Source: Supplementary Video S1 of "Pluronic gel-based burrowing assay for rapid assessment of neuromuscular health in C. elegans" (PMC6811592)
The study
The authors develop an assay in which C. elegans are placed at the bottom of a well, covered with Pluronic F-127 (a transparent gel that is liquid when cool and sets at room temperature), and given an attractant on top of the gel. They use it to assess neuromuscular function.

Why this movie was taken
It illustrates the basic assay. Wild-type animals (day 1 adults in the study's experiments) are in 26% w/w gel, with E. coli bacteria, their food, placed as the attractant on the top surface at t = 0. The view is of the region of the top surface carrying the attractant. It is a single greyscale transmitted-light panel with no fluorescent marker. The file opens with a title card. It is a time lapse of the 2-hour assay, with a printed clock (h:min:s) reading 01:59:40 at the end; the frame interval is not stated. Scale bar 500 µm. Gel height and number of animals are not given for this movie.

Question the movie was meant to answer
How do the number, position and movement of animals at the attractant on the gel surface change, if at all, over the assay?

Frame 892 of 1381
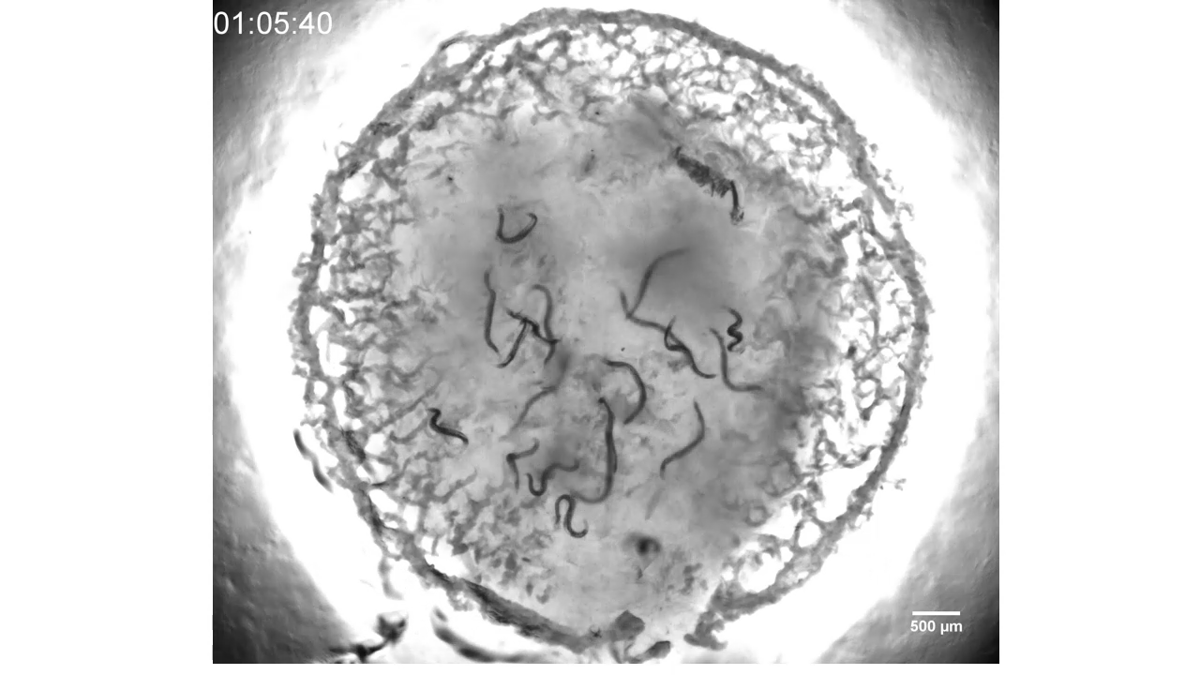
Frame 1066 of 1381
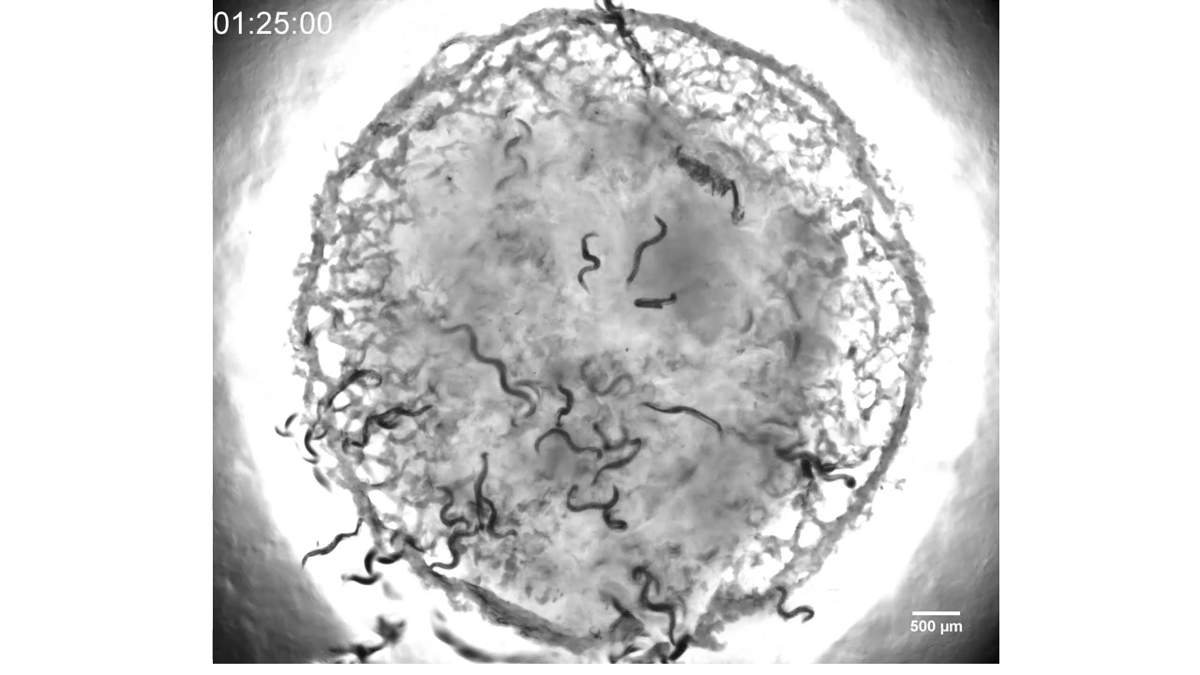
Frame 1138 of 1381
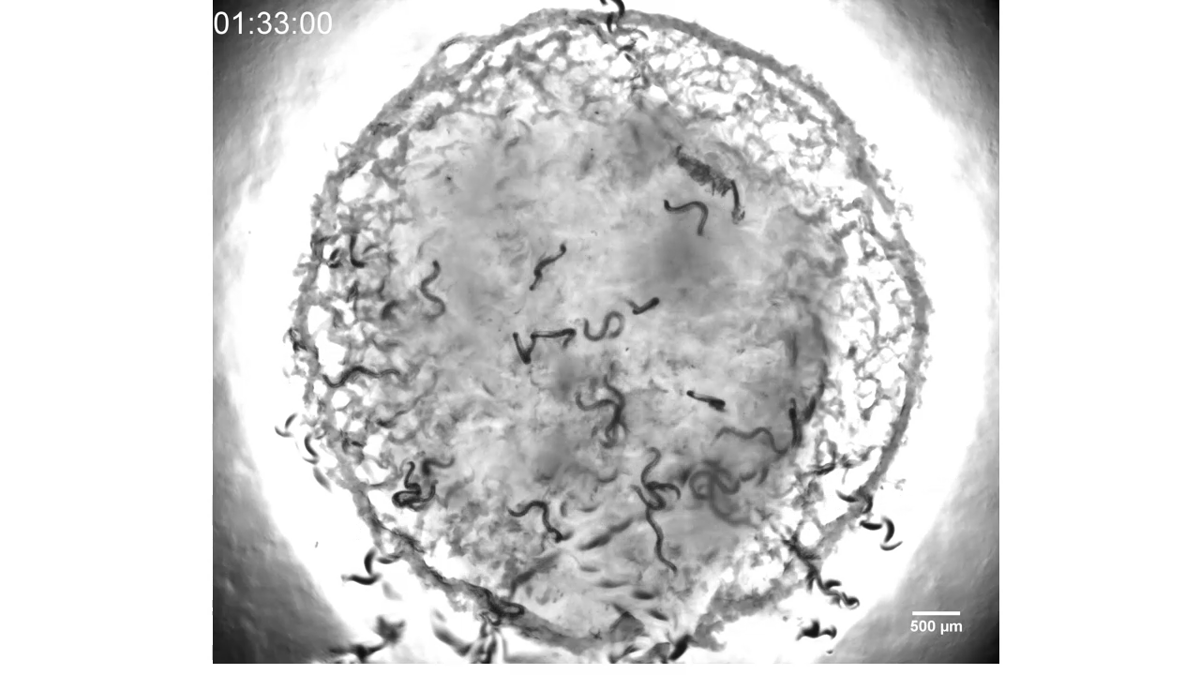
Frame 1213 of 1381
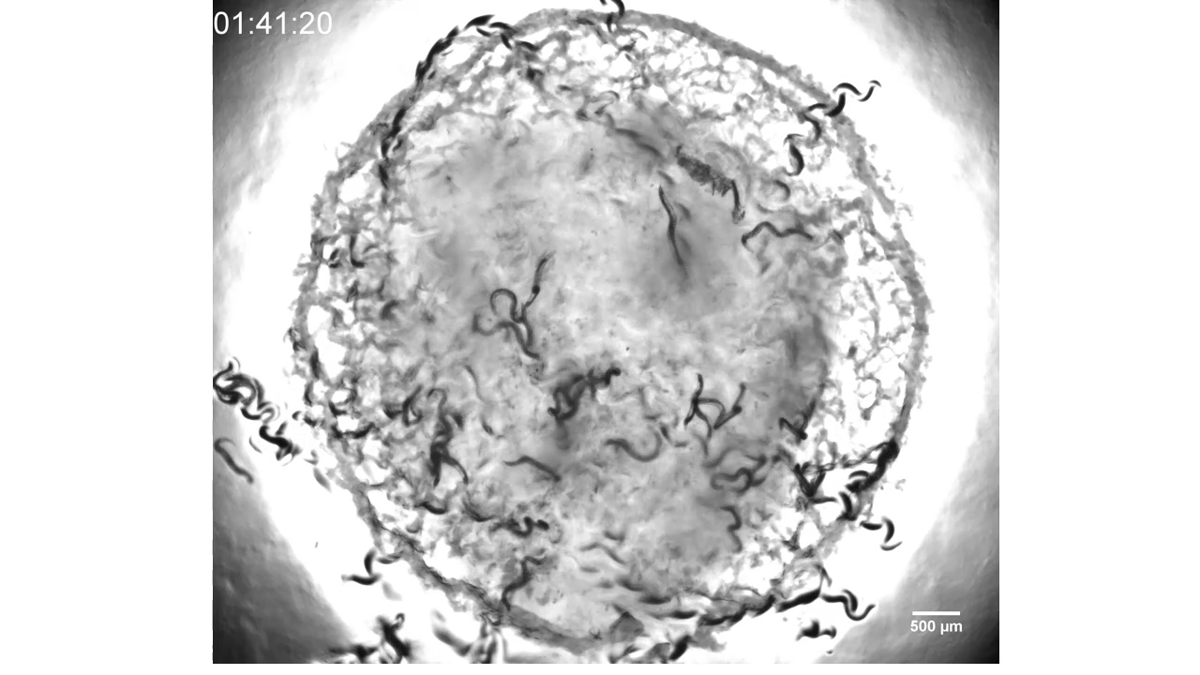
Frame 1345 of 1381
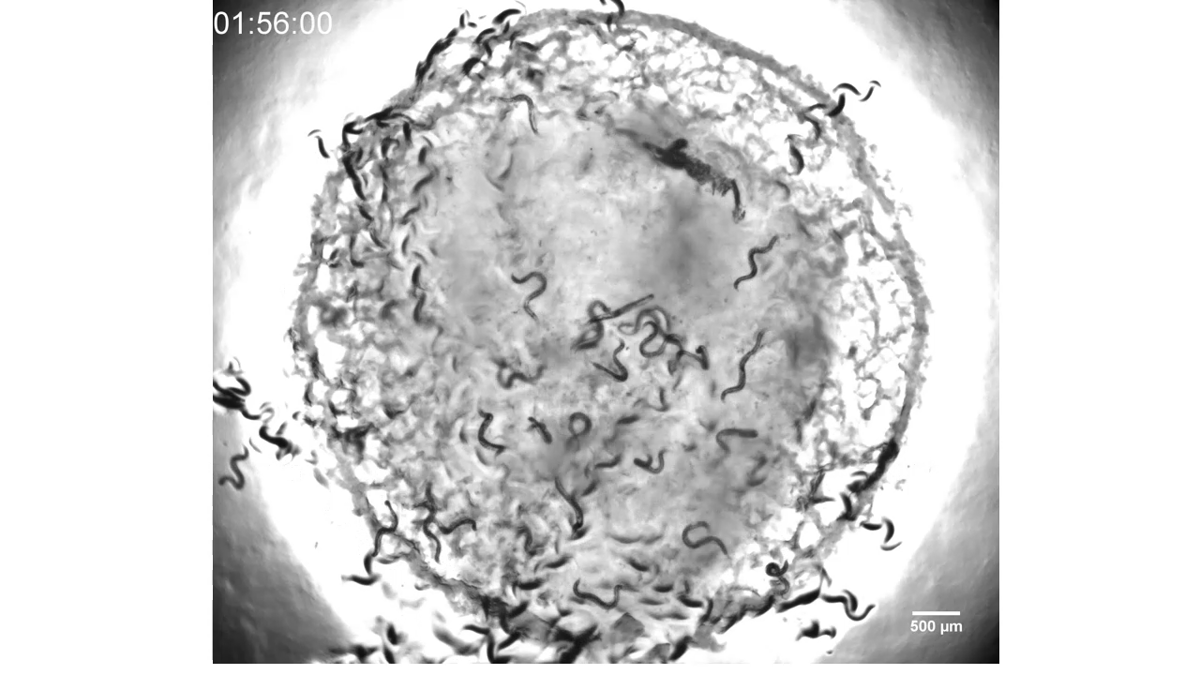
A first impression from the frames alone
Tangles keep re-forming at nearly the same place, over a persistent blurred dark hub. Seen: a diffuse dark spot lies just below centre in many views from about 1:02:40, and worms bunch or radiate from it or close to it at 1:02:40, 1:11:40, 1:16:00, 1:29:00, 1:33:20, 1:41:20 and 1:55:20. The spot remains at 1:20:20, when few worms are there. Tangles at random sites would be expected from chance encounters alone; recurrence at one locality suggests a fixed feature. Inference: a shared burrow mouth, a bacteria-filled shaft or a soft pocket. The notes treat tangles as transient and mark only the 1:12:00 hub.

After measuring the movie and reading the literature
Worm tangles follow crowding, not a special hub
In one movie, worms feeding on a gel surface tangle repeatedly just below the middle of the food patch (16 of 90 tangle episodes), but about as often as their crowding there predicts, and the "dark hub" is two different things: a blurred patch seen before any worm was seen in the food and a 14-minute spot that is probably a worm seen end-on.

The claim was that worms on the food keep tangling at one place, over a lasting dark hub that might be a shared burrow mouth. The deciding tests, focal stacks, individual tracks and a second well, cannot be run: there is one suitable movie.

The dark area is real, but it is two things. A broad blurred patch at about (558,464) holds its place from 48 to about 109 min and is not recovered in the last minutes. A blurred dark patch is already there at 1-10 min, before any worm is seen in the food, so worms arriving there probably did not make it. What it is remains untested. Beside it, a compact dark core appears at about 68.5 min, holds still, and goes at about 82.5 min. Worms run into it early on, and at the end it smears into oblique streaks. A similar blob lower down visibly bends into a worm shape before it disappears. I infer that the core is one or more worms standing steeply in the gel. It is absent at 5 of the 7 named times, so the first reader joined two features.

Do tangles prefer this place? The core holds 59 of 336 tangle peaks and 16 of 90 episodes, against 42.9 and 11.5 in plain proportion to worm area. But tangles everywhere rise faster than density, and on that relation the core is ordinary: 42nd percentile of sites for peaks, 65th for episodes, 46th in a second segmentation. The broad patch is at the 16th to 28th percentile. The busiest site is 0.65 mm away, near (600,370). Tangles within 60 px were not more common while the core existed.

Some measurements go the other way. By raw count the core is 27th of 356 sites. A null placing single worms independently gives about 24 peaks there against 58, a larger shortfall than its overall one (about 225 against 336), though it is biased low in dense places. Within 30 px the rate was highest while the core was present, when the core itself adds pixels. The density map includes the tangles, so the main test is partly circular, and only a large excess would have been detected. A weak attraction is not excluded.

The parts of the paper read and the figures viewed report counts on the surface, with no tangles or hubs; the Fig. 1a inset shows several such blurred patches. Figs 2 and 6-9 were not viewed. Transient clustering of N2 on food is known (PMC6522220). What remains is one brief episode of worms meeting at a probably half-buried worm.

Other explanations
1. Shared burrow mouth or soft pocket that attracts or traps worms throughout, about 10%. For: the excess over the independent-placement null and over plain proportion (59 against 42.9). Against: none over the density relation, no lasting core, broad patch predates worms in the food.
2. Short-lived meeting point at about 69-74 min, several worms converging on one half-emerged worm, about 25% as more than chance (it can hold together with the main account); a truly shared shaft is about 10% of the total. For: frames 934-964; the 30 px rate. Against: one episode, then about 10 min with the core present and few tangles.
3. Social or contact-driven clustering not tied to a place, about 40% as a contributor. For: more tangles than the null everywhere. Against: that null is biased low; N2 is a weak aggregator.
4. Broad patch as an out-of-focus bacterial clump, surface dimple or object deeper in the well: cannot be separated with one focal plane.
5. Segmentation artefact: unlikely, as two segmentations agree. Power is limited: about 75 extra peaks over 115 would be needed at the core to reach the top 5% of sites, so a weak attraction is not excluded.

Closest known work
Nearest: PMC6522220 (opened, passages), C. elegans clustering on food; N2 "disperse after initial transient aggregation", npr-1 worms form persistent clusters. Same: transient groups of moving adults on food. Differs: agar surface, no burrowing, no fixed hub. Left as new after it: nothing established; only one unreplicated episode of worms converging on a probably half-buried worm.
PMC6811592 (source, opened): same movie; counts on the surface, not tangle sites.
PMC3000325 (opened, passages): root-knot nematode juveniles form tight clumps in Pluronic F-127. Same gel; different species, stage, numbers and time scale.
PMC7252239 (opened, passages): aggregating mutants enter agar perforations more than N2, and it cites the idea that aggregation precedes burrowing. Differs: agar, made holes, mutants.

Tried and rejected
Windowed backgrounds and occupancy maps. A single-worm placement null: it favours a hub, but is not enough alone because it under-predicts tangles overall and samples too few worms from dense places. Raw tangle count at the core (rank 27 of 356): ignores density. Temporal background alone: hides the stationary core, so the test was repeated with a spatial background. The idea that worms made the broad patch: a patch is there at 1-10 min. The (690,255) patch as proof that patches repel tangles: most of its shortfall follows from low worm density. The (645,557) blob served as a visible case of a blurred spot that is a worm.

